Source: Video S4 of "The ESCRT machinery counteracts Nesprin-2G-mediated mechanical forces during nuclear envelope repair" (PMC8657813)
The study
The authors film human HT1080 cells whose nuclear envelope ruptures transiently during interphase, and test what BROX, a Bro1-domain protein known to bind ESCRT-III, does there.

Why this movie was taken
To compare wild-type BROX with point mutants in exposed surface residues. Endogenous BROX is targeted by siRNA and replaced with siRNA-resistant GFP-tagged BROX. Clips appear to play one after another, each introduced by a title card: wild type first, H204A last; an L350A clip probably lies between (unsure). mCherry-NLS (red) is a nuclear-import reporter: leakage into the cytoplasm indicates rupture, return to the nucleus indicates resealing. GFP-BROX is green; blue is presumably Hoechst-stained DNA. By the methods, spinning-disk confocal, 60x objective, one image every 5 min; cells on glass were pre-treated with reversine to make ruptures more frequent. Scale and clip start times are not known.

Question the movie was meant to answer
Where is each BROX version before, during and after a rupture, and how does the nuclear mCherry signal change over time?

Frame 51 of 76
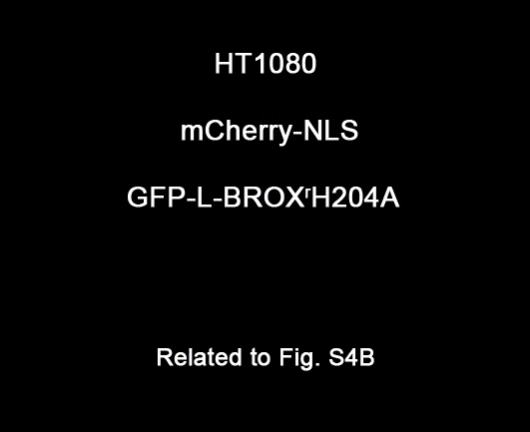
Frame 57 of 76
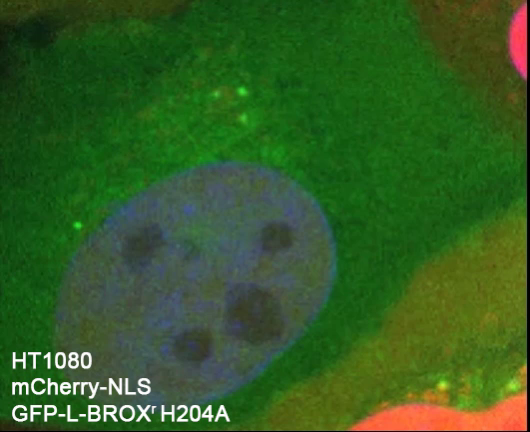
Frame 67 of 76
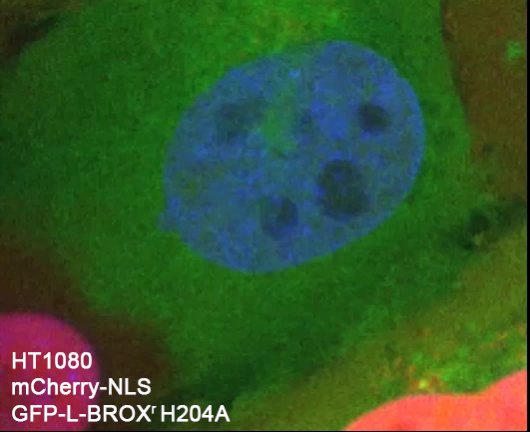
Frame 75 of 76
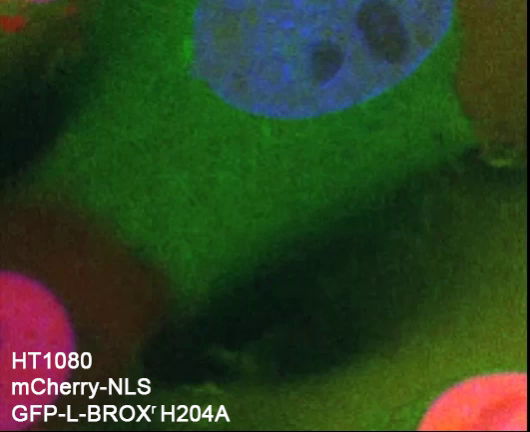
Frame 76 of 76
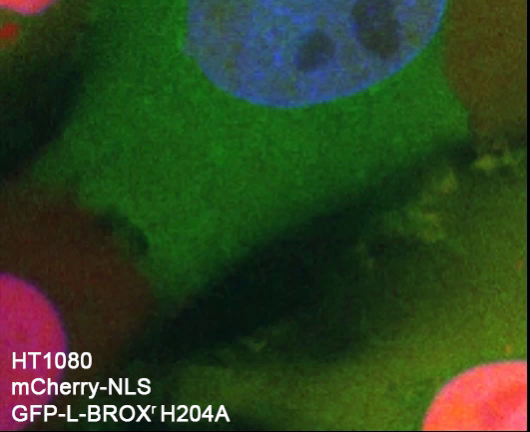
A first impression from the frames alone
The nuclear DNA signal appears to rise and become grainier when the nucleus ruptures, and stays that way. Frames: the H204A nucleus has smooth, dull DNA staining at 57-58. By 61 it looks distinctly stronger in the DNA channel, and at 65-76 it shows bright granules. The neighbouring intact nucleus shows no comparable change, which argues against a change in display scaling. Loss of mCherry changes the overlay's appearance but should not by itself raise another channel. The wild-type nucleus gives a similar but less certain impression. This is a judgement by eye on a compressed overlay. Inference: mixing with cytoplasm could change ions, proteins or crowding and so compact chromatin or alter dye access; a change in nuclear thickness or focus could look the same. Persistence during partial refilling would suggest a chromatin effect that outlasts the leak.

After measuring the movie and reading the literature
Some leaking nuclei shrink and look brighter
In two of six nuclear leaks measured, the nucleus lost over a tenth of its outline area and its DNA stain brightened by about a third, roughly as expected if the same DNA were packed into less space, although nuclear volume was not measured and the other four leaks showed a small change or none.

What could not be tested comes first: these are single-plane, compressed overlays, so nuclear volume, height and total DNA signal are unknown. The cause below is an inference.

What is seen is narrower than the first report. Of six leaks measured on glass, two nuclei (H204A and wild type) brightened strongly in the DNA channel, one weakly, and three hardly at all. In H204A, the reporter halves in one frame but Hoechst climbs for about 20 more minutes, from 61.9 to 87.6; an intact neighbour changes by 0-6%. In wild type it rises from 76.6 to 104.6, then falls to 92.2 as the reporter is re-imported.

Both nuclei also shrank: 14% by ellipse fit in H204A, 11% in wild type. The wild-type shrinkage survived three fixed thresholds and a threshold-free edge, with the neighbour within 4%. One adaptive outline made that neighbour seem to shrink 12%, which I attribute to its dim end being cut off. Across the six events, more area lost went with more brightening, but I chose end frames after seeing the data and two events are one cell.

The extra grain is not confirmed. Texture relative to mean brightness is not consistently raised in either strong case. It did rise in the weak third event, by 15-25%, so compaction is not excluded.

I favour deflation in the two strong events, at about 65%: lost protein lowers the pressure, the nucleus shrinks and its DNA is concentrated. Isotropic shrinkage predicts rises of 1.26 and 1.18, against 1.34 and 1.31; wild-type frames 16 and 18 exceed prediction further. Lost height, altered dye binding or focus may supply the rest. C408S lost 5% of its area without lasting brightening. L350A did not brighten at its leak, yet brightened later as its cropped area fell, so neither leakage alone nor brightening alone identifies the other. Persistence in H204A is confounded by a 20% drift in its neighbour.

Figures 1, 3 and 4 and supplementary Figures S3 and S4 show no DNA-only panel and plot neither DNA signal nor nuclear area at rupture; Hoechst served to track nuclei. Robijns et al. 2016 (PMC4962089) reported local contraction with temporary H2B brightening after ruptures, including in HT-1080 cells. What is left as new is small: two whole-nucleus cases, one partly reversing. Raw stacks with far-red H2B would decide between deflation and dye access.

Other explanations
1) Chromatin compaction or changed Hoechst binding by mixing (0.17 as main cause). For: rise above isotropic prediction; area x mean rises (WT 1537 to 1941); texture per mean up in the mmc3 event. Against: texture not raised in the two strong events; 3 of 6 leaks near nil. Untested: needs H2B and stacks.
2) Focus or z shift (0.10). For: single plane, moving cells, H204A internal structure changes after 64, H204A has only a cropped, red-saturated neighbour. Against: WT neighbour's area by gradient edge is steady; two strong cases both coincide with leakage.
3) Slow dye loading, display or codec drift (0.05 as main cause of the acute step). Real for the slow part: H204A neighbour +20% over 59-69, WT neighbour 54.6 to 71.1 over 9-19. Neighbours change 0-6% at the acute steps.
4) Red-to-blue crosstalk (0.03). Against: blue climbs to frame 64 after red loss is complete at 60; WT blue rises at 17-18 while red is returning; L350A and C408S lose red with little or no blue gain.
5) Deformation independent of rupture: shown to occur in L350A, 133 to 179 over 41-50 while its cropped area falls, so brightening is not specific to leakage and could contribute elsewhere.

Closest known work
PMC4962089 (Robijns 2016; opened), the nearest: after spontaneous severe ruptures, local contraction of the nucleus with focal chromatin condensation, seen as a temporary rise in H2B-GFP, in lamin A/C-knockout MEFs and sometimes HT-1080 clones. Same: mCherry-NLS leak, contraction, brighter DNA marker, only in some events, same cell line, single confocal sections. Differs: theirs is focal and by H2B; here whole-nucleus, by Hoechst, in reversine-treated HT1080 with endogenous BROX replaced. Left as new: two whole-nucleus cases with area and brightness tracked together, one partly reversing.
PMC9410708 (Lemiere 2022; opened): colloid osmotic pressure sets nuclear size in fission yeast; gives a mechanism by analogy, no rupture data in the passages read.
PMC12583611 (2025; opened): rupture and chromatin leakage in confined migration; no nuclear shrinkage or DNA brightening in passages found.
PMC7518249 (not opened): abstract says ATR-defective nuclei collapse with ruptures.

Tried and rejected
Threshold masks that merged text at frames 57-59 overstated H204A shrinkage (60,463 to 48,273 px over 59-64); replaced by text-free ellipse fits. Adaptive half-height outline made the intact WT neighbour seem to shrink 12%; checked with three fixed thresholds and a gradient edge, which keep it within 4%. C408S masks merged with a neighbour at 101-103 and 111; not used. First-pass CVs included rims and were dropped. H204A neighbour is red-saturated and cropped, so a weak control. L350A area from frame 44 is cropped. mmc3 83-84 baseline is itself a nucleus refilling from an earlier leak: against frame 82 the rise is only about x1.07. A check failed on a missing module. Constriction movies not measured.

